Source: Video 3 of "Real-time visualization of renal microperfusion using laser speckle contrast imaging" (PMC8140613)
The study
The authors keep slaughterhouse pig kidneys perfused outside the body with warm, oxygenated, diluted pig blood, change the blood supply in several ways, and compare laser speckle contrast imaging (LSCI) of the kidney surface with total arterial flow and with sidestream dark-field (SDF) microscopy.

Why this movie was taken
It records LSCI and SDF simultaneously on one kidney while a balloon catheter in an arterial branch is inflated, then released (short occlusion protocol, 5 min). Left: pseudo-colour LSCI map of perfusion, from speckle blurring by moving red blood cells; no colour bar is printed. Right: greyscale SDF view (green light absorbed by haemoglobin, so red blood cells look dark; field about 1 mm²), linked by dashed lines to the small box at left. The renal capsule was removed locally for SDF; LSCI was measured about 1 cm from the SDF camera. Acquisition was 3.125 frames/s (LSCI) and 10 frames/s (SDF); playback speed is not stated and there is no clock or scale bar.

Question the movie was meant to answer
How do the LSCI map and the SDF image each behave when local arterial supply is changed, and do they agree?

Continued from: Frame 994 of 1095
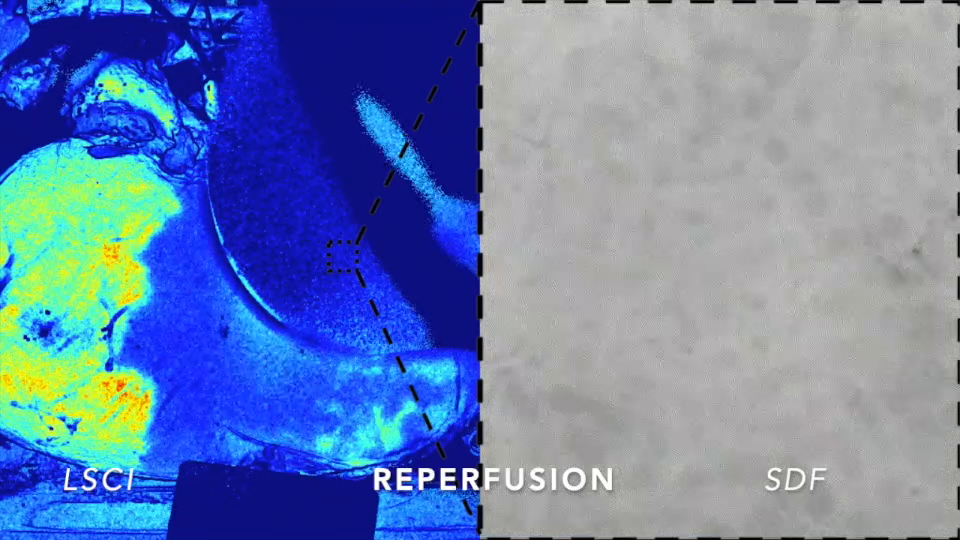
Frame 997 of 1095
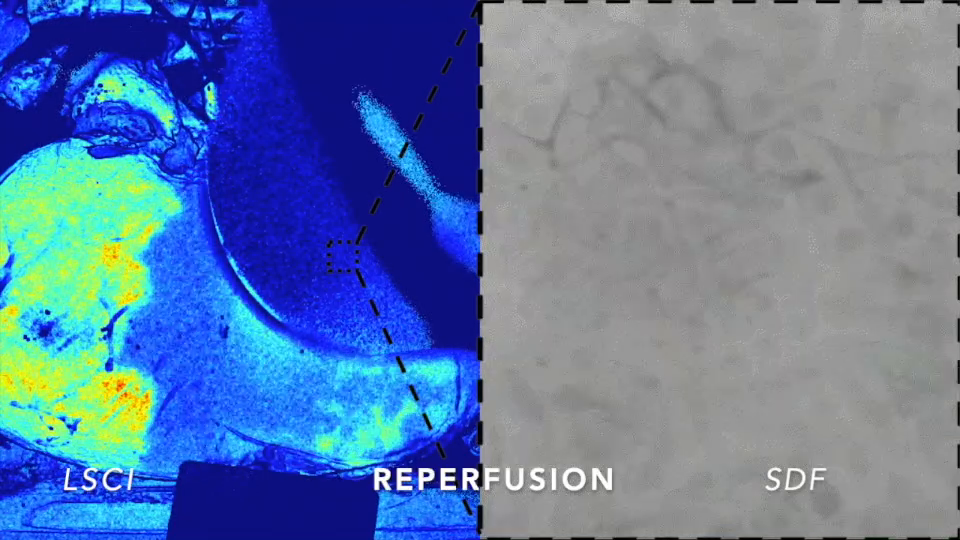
Reperfusion is under way: arterial blood is returning to the occluded territory. LSCI rises over successive frames across the whole territory, including the patches near the far pole. The rise does not advance from the scalloped border, which remains visible, so blood is probably arriving through the territory's own reopened branch rather than through neighbours. Signal is still well below that of spared cortex, which dims slightly; if this lasts, it would mirror the earlier diversion, as open branches give back flow.

In SDF, the branching junction darkens first, then peritubular capillaries around adjacent tubules join into continuous loops while the whole field keeps darkening, as returning haemoglobin would cause. Visible blood is returning faster than measured motion: the field is already back to about its baseline darkness while LSCI has made only a small part of its rise. Filling is patchy, with much of the field still lacking a network. The cortex slides back as it re-expands, which probably also shifts focus, since the dark fragments near the field edge blur. Unlike the reappearance of the network during ischaemia, this one coincides with rising LSCI.

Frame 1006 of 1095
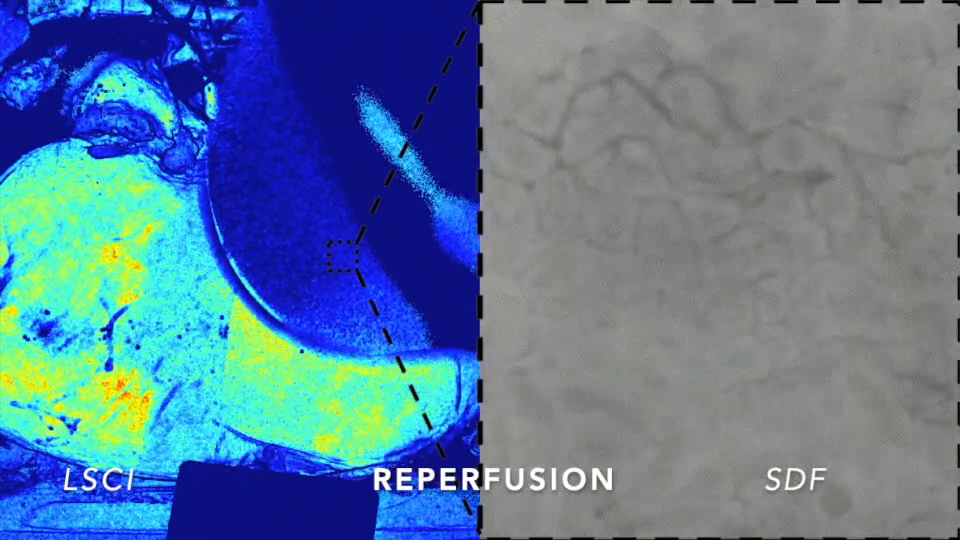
The reopened branch is rapidly restoring flow to its whole territory. LSCI climbs in a few steep steps, and the scalloped border almost dissolves without moving inward, as expected if blood arrives through the territory's own arterial tree. The patches near the far pole began higher and had less to regain, so the more starved cortex around them now catches up. Spared cortex dims further, supporting diversion during occlusion and flow now being shared again. The step at the presumed capsule edge returns with flow, which strengthens the idea that the capsule damps a motion-dependent signal.

In SDF, peritubular capillaries darken and join into loops around more tubules, spreading from the junction region into neighbouring tissue. The field becomes darker than it was at baseline while LSCI in the territory is still below baseline, so the microvessels probably refill, and even hold extra blood, before motion has fully recovered. Much of the remaining field still lacks a clear network, through slower filling or defocus. Such prompt recovery argues against widespread failed reflow. Both methods now agree on reperfusion, but LSCI recovers more evenly while SDF shows patchy capillary filling.

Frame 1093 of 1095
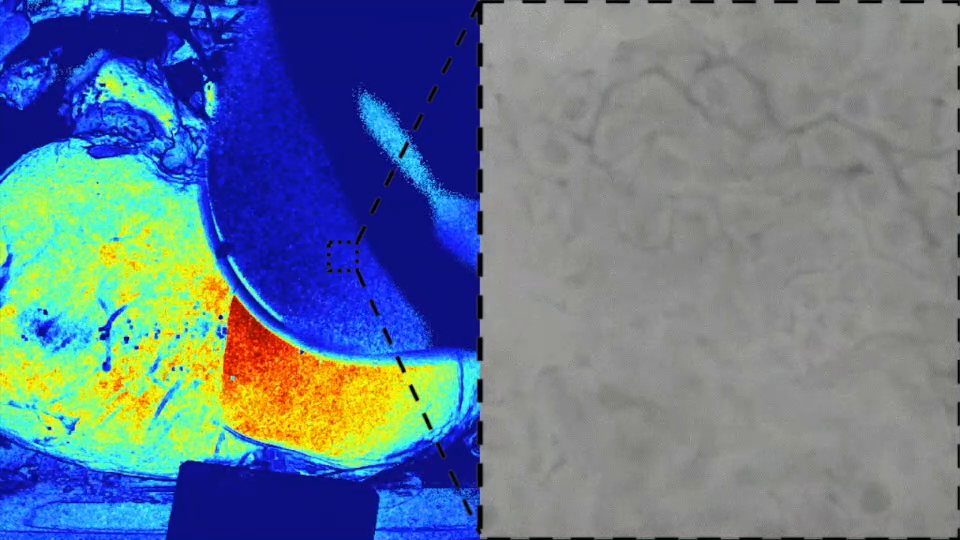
The reopened branch has carried its territory past the baseline level. LSCI climbs steeply, crosses baseline near frame 1010, peaks around frame 1050 and then eases slightly. The scalloped border is gone and the strong step at the presumed capsule edge is back. Under the capsule and outside it alike, the territory now exceeds every baseline frame. Spared cortex also ends a little above baseline, but by much less, and the excess is shaped like the occluded territory. This is probably postischaemic hyperaemia, with dilated resistance arterioles; without a colour scale its size cannot be given. The patches near the far pole, which lost less flow, barely overshoot, as expected if hyperaemia follows ischaemia.

In SDF, the peritubular network stays connected, loops outline more tubules along one side, and the rapid beat returns. The field first becomes darker than at baseline, then lightens part of the way back, as expected if an excess of blood in the microvessels subsides. Some lines thin too, while the cortex keeps sliding back, so focus may contribute.

Both methods agree on loss and return of perfusion. LSCI tracks it across the territory; SDF shows which capillaries hold visible blood, and depends on focus.

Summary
Renal arteries branch into near end-arteries, so each branch supplies its own cortical territory and the peritubular capillaries around its tubules. The perfused kidney stayed stable until balloon occlusion. From about frame 177 red-cell motion fell throughout one territory, was half lost by frame 193 and left a scalloped border with spared cortex. The SDF field began to pale near frame 199 and few capillaries remained visible by frame 223, probably as blood drained without replacement. Residual motion fell more slowly to about frame 295, then stayed near its floor to frame 991. The border never retreated, so neighbouring branches gave no visible rescue.

SDF darkening and the LSCI rise began together, near frame 993, and the border almost dissolved by frame 1006. The rise came across the whole territory, as expected from its own reopened branch. By frame 1093 flow exceeded baseline and peritubular loops were visible again. Playback speed is unstated; if the 5 min occlusion plays without cuts over frames 177 to 993, each frame is about 0.37 s.

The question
The movie answers partly. LSCI clearly follows local supply: it falls from frame 177, stays low through frame 991 and recovers within about 20 frames of release. SDF agrees in direction, since the field pales and its rapid beat stops, then darkens and beats again. The timing differs. SDF paling starts about 22 frames after LSCI falls, which may be blood outlasting flow or imperfect alignment. At release both start together, but the SDF field is back to baseline darkness by about frame 997, before LSCI by about frame 1010. In between they diverge: at frame 709 capillaries are traceable again while LSCI remains low, and they fade by frame 847 without a matching flow change. The cortex slid roughly 0.3 mm beneath the SDF camera during occlusion and partly back after release, probably losing and regaining turgor, so focus and field both changed. LSCI reports motion across a territory; SDF reports visible blood and depends on focus. The sites were about 1 cm apart, and neither red-cell velocity nor total arterial flow is measured here, so quantitative agreement remains untested.

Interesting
1. Flow fell in two phases: steeply by frame 202, then slowly until about frame 295. The tail could be capillary and venous drainage. The tail is clear, its cause moderately likely. Test: clamp the vein with the artery and measure venous outflow; drainage predicts a shorter tail.

2. Far-pole patches kept more signal during occlusion, the strongest declining slowly until about frame 571, and barely overshot afterwards. They may have an accessory or overlapping supply, or a leak past the balloon. The persistence is clear, the cause uncertain, and optics could contribute. Test: map the arteries by angiography or vascular casting, and inject tracer during occlusion.

3. The territory ended above every baseline frame, under the capsule and outside it, while spared cortex rose much less. A companion occlusion movie from the same study also overshoots after release and then returns to baseline. Postischaemic hyperaemia through arteriolar dilation is therefore likely, though its size is unknown without a scale. SDF darkened beyond baseline too, consistent with extra microvascular blood. Test: record longer with branch flow and pressure, vary occlusion time, and block adenosine or nitric oxide signalling.

